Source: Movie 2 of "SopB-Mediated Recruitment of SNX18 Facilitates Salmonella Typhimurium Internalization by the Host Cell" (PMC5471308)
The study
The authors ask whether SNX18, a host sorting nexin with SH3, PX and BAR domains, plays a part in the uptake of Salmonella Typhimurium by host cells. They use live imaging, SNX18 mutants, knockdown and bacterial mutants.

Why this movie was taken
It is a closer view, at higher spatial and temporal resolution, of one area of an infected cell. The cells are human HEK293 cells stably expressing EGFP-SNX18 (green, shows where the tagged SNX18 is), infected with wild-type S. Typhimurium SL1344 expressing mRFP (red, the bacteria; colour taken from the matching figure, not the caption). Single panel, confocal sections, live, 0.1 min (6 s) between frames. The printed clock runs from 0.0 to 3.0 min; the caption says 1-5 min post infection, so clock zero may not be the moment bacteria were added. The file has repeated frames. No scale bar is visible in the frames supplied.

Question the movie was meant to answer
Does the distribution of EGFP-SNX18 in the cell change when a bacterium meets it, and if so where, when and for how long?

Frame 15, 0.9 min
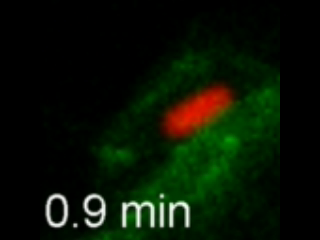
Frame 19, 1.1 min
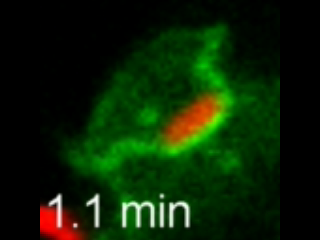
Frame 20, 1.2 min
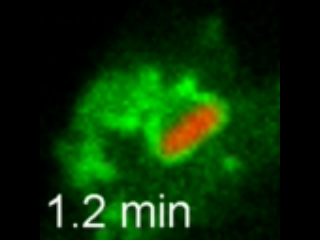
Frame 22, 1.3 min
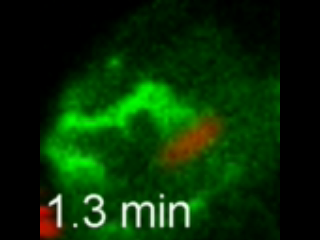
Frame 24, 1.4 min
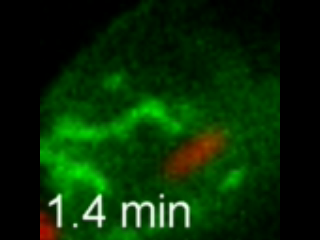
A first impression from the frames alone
The bright EGFP-SNX18 line switches from the cell-facing to the outer side of the bacterium within about 12 s. Seen: at 1.1 min the sharp SNX18 line lies on the cell-facing flank, at 1.2 min SNX18 lies on both flanks, and at 1.3 min the strong line lies on the outer side while the cell-facing band has nearly gone. Later lines (1.4 min, and 1.7 min onward) also lie outward of the bacterium. Inference: if SNX18 marks the strongly bent or lipid-altered boundary of the cell, the bacterium crosses that boundary between 1.1 and 1.3 min. The side switch would then date folding-over or closure, which the movie cannot otherwise show. The notes treat the coat and the folds as two separate pulses; one boundary passing over the bacterium is a simpler reading. A focus change at 1.2-1.3 min, suggested by the mRFP drop, is the main alternative.

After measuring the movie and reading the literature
SNX18 cup closes, then coat leaves engulfed Salmonella
The host protein SNX18 lines the cup under one entering bacterium, then rings it, then fades from it while staying bright on membrane further out, a sequence the source paper already shows, draws and describes.

When Salmonella enters a cell, the surface folds around it and pinches off as a vacuole. The first reader saw the bright SNX18 line on the cell side of one bacterium at 1.1 min and on the far side at 1.3 min, and asked whether this dates enclosure.

Two tests that claim needs cannot be run here: no label shows whether the bacterium is still reachable from outside, and there is no stack to rule out a change of section. Bacterial red halves between 1.2 and 1.3 min, so a shift in height probably contributes.

The order itself is there, in one event. Cell-facing and outer SNX18 are 189 and 66 at 1.1 min, 149 and 109 at 1.2, and 75 and 101 at 1.3. At 1.2 min 93% of the perimeter is bright, a nearly complete ring; by 1.4 min it is gone. The strong line at 1.3 min lies about 35 pixels outward, and an outer outline existed from 0.9 min. So a single boundary does not simply pass over the bacterium. A cup becomes a ring and loses its coat, while membrane outside stays bright.

Other movies are mixed. In Movie 3, with two bacteria end to end, the SNX18 centroid moves from 38 pixels on the cell side to 44 on the outer side between 0.5 and 0.9 min (some clipping). Movie 4 shows a ring then loss but no switch. Movie 1 shows a weak switch without an early cup. In Movie 5 the lipid-binding mutant makes no strong coat, yet its flank ratio still falls from over 30 to 0.81 as the cell closes round the bacterium. The ratio alone is therefore not a clock for SNX18 or closure; the strong band and ring are the specific part.

The source paper already has this. Figure 3A prints these frames with arrowheads at 1.2-1.4 min, and its diagram draws SNX18 under, around, then only outward of the bacterium. Figure 3B shows cup, ring beside a separate plasma-membrane line, then loss. The text says ruffles fold back to enclose bacteria and SNX18 then leaves the vacuole. All eight main figures were opened. Access tests for sealing exist in fixed cells (PMC8339009).

What remains is a set of flank numbers and one two-bacterium progression: a small refinement. Why SNX18 leaves is untested here.

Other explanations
(a) Change of focal section as the main cause, about 18%, and a likely contributor. For: single sections; red halves at the same step; a much broader cell profile enters the plane. Against: order recurs in Movie 3 and Fig 3B; red edge sharpness barely changes (0.080 to 0.075), though a confocal shift can dim without blur, so this is weak; in Movie 3 the two bacteria dim one after the other (inner 166 to 95 at 0.6-0.7 min; outer 203, 146, 59 at 0.7-0.9), which suggests movement of each bacterium, not a stage jump. Not excluded.
(b) Bacterium crosses one boundary, about 5%. For: it moves inward about 10-12 px per step. Against: near-complete ring and earlier outer outline.
(c) Cytosolic fill of the fold without membrane recruitment, about 2% for Movie 2. For: reproduces the ratio drop in Movie 5. Against: Movie 2 band is 3.29x cell signal; Movie 5 never exceeds 1.35x near the bacterium (slightly different shell measures).
(d) Bleed-through or bleaching: red and green change differently, and Fig 3B uses unlabelled bacteria. Rejected.

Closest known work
PMC5471308 (source; opened): same event, same movie, same dating of enclosure and scission; lacks only flank numbers and the two-bacterium axis profile, which is all that is left as new.
PMC8339009 (opened, passages): open versus sealed Salmonella compartments told apart by outside antibody and CellMask; Rab10 leaves and dynamin-2 is recruited. Fixed cells; no SNX18 time order in the passages read.
PMC2966440 (opened, passages): SNX18 raises macropinosome number and sits on early macropinosomes; no bacterium or side order in the passages read.
PMC7614961 (search result only): Dictyostelium cup closure in 3D; different system.

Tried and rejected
Duplicates and clipping; flank and shell profiles with pre-contact frames as low reference; red sharpness; Movie 3 axis profile; flank test in Movies 1, 4, 5. Flank ratio rejected as a closure clock: Movie 5 passes through 1 without recruitment. Discarded: a check pole value at frame 32 (clock text); Movie 4 frames 14-15 in a check (tracker jumped to another bacterium); Movie 4 frame 12 is weak (area 70). Later lines from 1.7 min as a continuation of the same band: not supported, since the 1.3 min line fades by 1.5-1.6 min and flanks are near 1:1.

